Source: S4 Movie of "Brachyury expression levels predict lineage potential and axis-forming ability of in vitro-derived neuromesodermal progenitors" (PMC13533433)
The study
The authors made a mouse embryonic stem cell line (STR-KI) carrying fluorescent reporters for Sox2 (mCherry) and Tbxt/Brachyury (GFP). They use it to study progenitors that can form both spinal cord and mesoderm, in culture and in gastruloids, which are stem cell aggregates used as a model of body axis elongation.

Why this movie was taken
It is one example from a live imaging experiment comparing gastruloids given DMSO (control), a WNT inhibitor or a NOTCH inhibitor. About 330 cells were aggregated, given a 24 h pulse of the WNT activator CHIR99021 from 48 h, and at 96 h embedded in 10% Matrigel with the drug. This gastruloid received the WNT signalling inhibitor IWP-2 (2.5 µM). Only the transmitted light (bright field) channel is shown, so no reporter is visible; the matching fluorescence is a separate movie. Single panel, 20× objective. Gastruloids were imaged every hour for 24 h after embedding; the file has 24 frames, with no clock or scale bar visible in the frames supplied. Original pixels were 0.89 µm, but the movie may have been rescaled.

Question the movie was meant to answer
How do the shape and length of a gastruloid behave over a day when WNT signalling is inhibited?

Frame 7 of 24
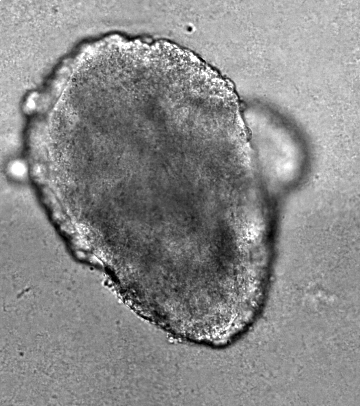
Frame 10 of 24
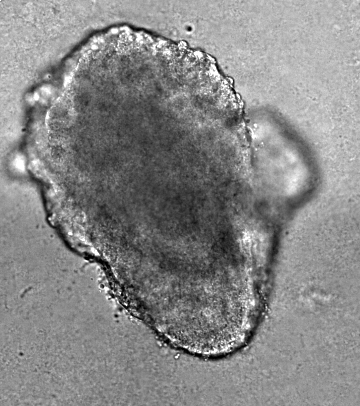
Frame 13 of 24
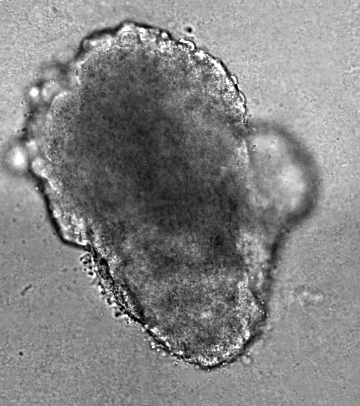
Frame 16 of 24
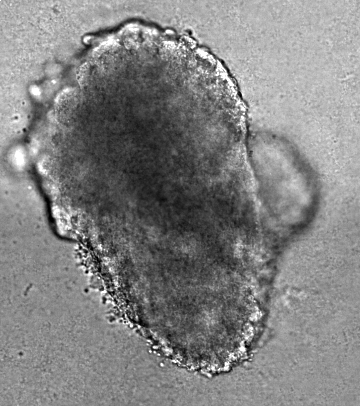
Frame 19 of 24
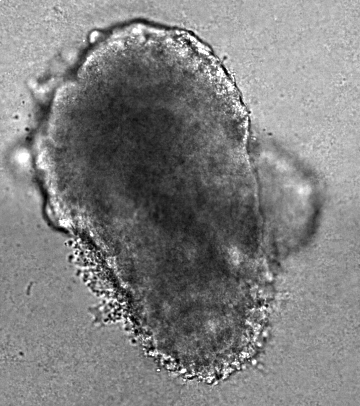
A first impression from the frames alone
Surface loosening spreads around the lobe in order and stops at the notch. Small bodies first collect just on the lobe side of the notch (frames 6-10), form a pile there (11-16), and the granular texture then reaches the tip (about 16-19) and the dome-facing flank (19-24). It does not cross the notch into the coherent cap during the movie. The notes record the regional difference, but the ordered spread with a sharp stop suggests either a travelling change, such as loss of adhesion passed between neighbours or local matrix remodelling, or a pre-existing graded maturation revealed in time. The notch itself could be a tension boundary between cell types.

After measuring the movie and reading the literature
Gastruloid lobe sheds cells; travelling order unproven
In one WNT-inhibited gastruloid in Matrigel, a loose and later spiky coat of cells covers the tapered lobe and stops at the notch, but the apparent travel of this loosening around the lobe is not secure, and control gastruloids show similar loosening with a less clean limit.

First, what cannot be shown. There is one gastruloid per condition, no focus-corrected stack, no lineage, adhesion or cell-death stain, and Fig 4 could not be opened. Cause and mechanism are therefore untested.

A gastruloid embedded in Matrigel with a WNT inhibitor becomes two-sided: the upper cap keeps a clean edge while the tapered lobe grows a granular coat. The first reader saw this coat travel from the notch round the tip and stop at the notch. The stop is real in this movie. The travelling order is not secure.

The stop. In frame 24 the texture ratio falls from 2.24 on the lobe side to 0.73 above the notch, with 1.6-2.9 over the lobe. This measure is not specific: the coherent cap reaches 1.74 in one sector, and the cap beside the notch is blurred. The conclusion leans on direct viewing, where the cap shows no spiky fringe. From frame 19 the lobe's coat has thin, pointed protrusions, so some of it is spreading cells.

The order. A pile does build below the notch. But bodies are near the tip by frames 5-6 and on the far flank by frames 8-9, and onset order changes with threshold. The far flank comes into focus as its texture appears.

Other movies. All 3 bright-field gastruloids loosen unevenly, including the DMSO one, so WNT inhibition is not needed. Only 1 of 3 keeps a clean stop. With the NOTCH inhibitor, granularity reaches the upper dome late and the lobe contains bright Tbxt clusters. Under DMSO the reporter-rich tongue stays smooth, but a reporter-positive side bud loosens underneath.

Why there? In the matching fluorescence, the top cap starts reporter-rich and the lobe poorer, and the final fringe on the lobe is almost without reporter. But reporters do not step clearly at the notch: in frame 4 the lobe side is brighter, 146/44 against 92/26. The best reading, inferred, is mesoderm-like cells leaving the surface into matrix as each region matures. Early round bodies may be dead cells.

The text and legends I read do not mention the fringe. Migrating halos from CHIR-pulsed gastruloids on Matrigel are published (PMC13752376). What remains is a single clean case of where such a halo starts and stops: ordinary, though useful for planning a stained repeat.

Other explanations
1. Travelling loss of adhesion or matrix remodelling (about 7%). For: dome-facing flank roughens last. Against: early bodies at several sites, threshold-dependent onset order, and bodies along most of the near flank within frames 6-8 in S6.

2. Focus change producing part of the apparent order (about 60% as a contributor to the dome-side onset; not exclusive of the main reading). For: halo shrinks as texture appears. Against as a full account: fringe and protrusions extend beyond the old outline.

3. Dead cells or debris shed and lodging by the notch (about 20% as main cause). For: early bodies are small, round and dark; no viability stain, and the authors declined a requested cell-death assay. Against: later pointed protrusions and similar loosening in DMSO.

4. Notch as a tension boundary (about 10%, untested). S6 has a similar notch with a pile beside it, but a sheltered corner fits equally.

5. An IWP-2-specific effect: against it, S2 and S6 loosen too.

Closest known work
PMC13752376 (opened), nearest. Mouse gastruloids on ECM, including Matrigel, show individually migrating mesenchymal cells around the body, measured as a spreading ratio. Adhesion to fibronectin, collagens and Matrigel depends on the CHIR pulse; 10% Matrigel gives an intermediate phenotype and 100% only small peripheral patches of migrating cells. E-cadherin is largely lost and N-cadherin is high at outer edges. Same: CHIR-pulsed gastruloids, Matrigel, peripheral cells, days 4-5. Differs: coated surfaces, no hourly map around the perimeter in the passages read, and prominent T/Bra-positive streams. What is left as new: only where and when the halo starts in embedded gastruloids, and that rests on 1 clean case.
PMC10866519 (opened): active crawling in elongation; no retrieved passage described a fringe.
PMC9033300 (abstract only): local loss of E-cadherin contacts; the abstract shown does not mention outgrowth.
PMC12633790 (abstract only): cadherin/integrin/ECM control of presomitic mesoderm fluidity in embryos.

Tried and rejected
A travelling wave, unsupported. A WNT-inhibitor-specific effect. A general rule that loosening marks the reporter-low domain, narrowed because S2/S3 and S6/S7 are mixed. First outline captured only textured arcs. Segmentation of S2 failed, so S2 was judged by eye. First blob threshold was too high; the softer one fired on the coherent cap. A first reporter measurement crashed and was redone. Fig 4 unavailable. Needed but impossible here: focus-corrected stacks, cadherin/Tbx6/laminin and cell-death stains, more gastruloids per condition.

